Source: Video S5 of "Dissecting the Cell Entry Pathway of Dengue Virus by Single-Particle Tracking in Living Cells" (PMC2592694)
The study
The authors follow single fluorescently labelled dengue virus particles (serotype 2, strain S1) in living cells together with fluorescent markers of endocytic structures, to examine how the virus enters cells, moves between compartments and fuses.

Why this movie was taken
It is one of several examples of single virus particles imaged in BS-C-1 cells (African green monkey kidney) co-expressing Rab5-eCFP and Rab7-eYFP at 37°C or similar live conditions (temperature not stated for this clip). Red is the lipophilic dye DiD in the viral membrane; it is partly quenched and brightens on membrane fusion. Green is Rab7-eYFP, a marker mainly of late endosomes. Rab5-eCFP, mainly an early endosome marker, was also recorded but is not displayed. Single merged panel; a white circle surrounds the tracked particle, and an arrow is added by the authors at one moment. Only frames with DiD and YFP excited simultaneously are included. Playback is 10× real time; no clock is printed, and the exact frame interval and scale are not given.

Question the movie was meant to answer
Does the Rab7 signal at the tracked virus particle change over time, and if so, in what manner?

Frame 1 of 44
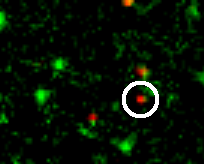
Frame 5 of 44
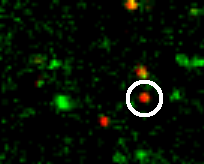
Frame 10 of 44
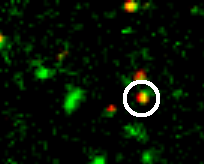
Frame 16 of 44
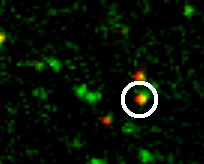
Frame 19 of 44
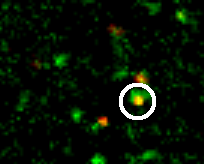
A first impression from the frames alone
Tracked carrier gains Rab7 in one abrupt step and keeps most of it. Seen: the DiD spot is Rab7-poor at frame 7, partly overlapped at frame 8 and strongly overlapped by frames 9-13, with a faint Rab7 patch on the neighbour-facing side. No bright donor arrives; the large Rab7 endosome stays apart. Known: Rab conversion on maturing endosomes is usually gradual, whereas fusion with a Rab7 endosome adds Rab7 quickly. Inference: a dim, small Rab7 endosome merged with the carrier. Fast local recruitment, or a Rab7 domain rotating over the virus, is not excluded.

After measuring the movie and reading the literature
Virus carrier gains late-endosome marker over seconds
In one filmed dengue virus (1 of 1), its compartment quickly brightened with the late-endosome marker Rab7, as the authors themselves labelled; whether this took one step or several frames is not settled, the marker later fell for about ten seconds, and membrane merging itself cannot be tested in this clip.

Said first: the tests that would prove merging (Rab5 frames, faster DiD frames, raw data, a fusion block) are not possible on this clip, and the step test did not favour a clean step. Everything here rests on one virus and one event.

The reader saw a dengue virus carrier gain Rab7 between frames 7 and 13. That gain is real. YFP around the DiD centroid goes from 37±23 (frames 1-7) to 178±17 (frames 11-13), against 0±25 in random discs; wider discs rise too, so Rab7 did not merely slide over the virus. Red and green brighten together (r=0.77, frames 1-21), which could mean a focus change, but the gain remains 95±21 after adjusting for red and the neighbouring virus does not follow. Red saturation limits that test.

Two parts need narrowing. The gain is not clearly one step: over frames 1-13 a roughly five-frame ramp fits better, but over 16-22 frames the difference is only 1-2 BIC units, so neither is excluded. The arrowed jump of +61 follows a -44 dip, and Video S4, shown as gradual, has jumps of +65 and +85. Nor does the carrier keep its Rab7 throughout: it falls to 54±15 in frames 28-32, then recovers.

A dim neighbour-side patch is present, but it was already there in frames 1-3, gone at frame 7 and present again at frame 8. It is a candidate donor whose arrival is not seen.

The best-supported explanation is docking and at least partial merging with a small dim Rab7 endosome (about 50%). Reversible docking is the main rival. The dip follows a fast move, yet the virus still had Rab7 just after it, and a comparable dip occurs in Video S2. Green at the old site was similar before and after, so no clear hand-over is shown.

Other movies give no clean repeat. Video S2 event C has a visible donor and a sharp jump, but its carrier was already Rab7-positive. S4 has no comparable sustained gain (0 of 52 windows); S3 has 14 of 229 windows amid heavy fluctuation.

The source paper already states the main point: the legend says this endosome merges with a Rab7-positive endosome at the arrow, one of the 45% merging cases. Figure 3C shows an approach I could not find at the arrow, by eye only. Figures 4 and S1 add no trace of this event. Merger versus gradual acquisition is also reported for retrovirus carriers. This is a rediscovery of a labelled event, with a modest caution about how abrupt and lasting it is.

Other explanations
1. Reversible docking or overlap with a separate Rab7 compartment (about 22%). For: Rab7 lies to one side; it falls after the fast move at 25->26; green (350-420 units) remains at the old site in frames 26-28. Against: 94 and 128 at the virus in frames 26 and 27, after the move, although frame 27 has another green patch touching it; site green before the move was similar (250-416), and contains the neighbour virus's compartment; Rab7 recovers from frame 34.
2. Rapid local recruitment (about 15%). For: no donor seen, short-window ramp, intermittent baseline (69 in frames 4 and 6). Against: faster than S4 (3-5 vs about 22 frames), but the S4 fit itself cannot tell ramp from step (427.7 vs 427.5).
3. Focus/height change or display noise (about 10%). For: red-green r=0.70 over the movie and 0.77 over frames 1-21, saturation; r=0.52 within frames 1-7. Against: r=-0.02 within frames 8-22, gain persists after red adjustment, neighbour virus does not follow (r=0.13). Saturated red weakens this test.
4. Pre-existing Rab7 domain rotating over the virus (about 3%). Against: 10 px disc also rises from 10 to 85.

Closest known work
Nearest: PMC2592694 (source, opened in passages): same event and same interpretation, arrow included. Left as new: only an intensity trace of this clip, with an unresolved rise time and a later dip. PMC4065388 (opened): retrovirus carriers gain Rab5 by abrupt merger (15 of 22; 9 of 18) or gradually; same two modes, different virus and marker. PMC10397212 (opened): kiss-and-run, collisions and fusions precede APPL1-to-EEA1 conversion; different markers, no virus. PMC9359993 (search opening only): kiss-and-run of Rab5 vesicles with sorting endosomes. Semliki Forest virus Rab7-domain work: not found by search, known only through the source's Discussion.

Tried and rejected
Shift of existing Rab7 onto the virus: rejected by wider discs. Focus as sole cause: not supported after red adjustment, but red saturates. Large Rab7 endosome as donor: it stays apart. Figure 3C merge panels: no by-eye match in S5. S2 event C as a clean positive control: withdrawn after window test (78 -> 139, carrier already Rab7-positive). S4 as clean ramp: step and ramp tie. S3: jump SD 46, too noisy.

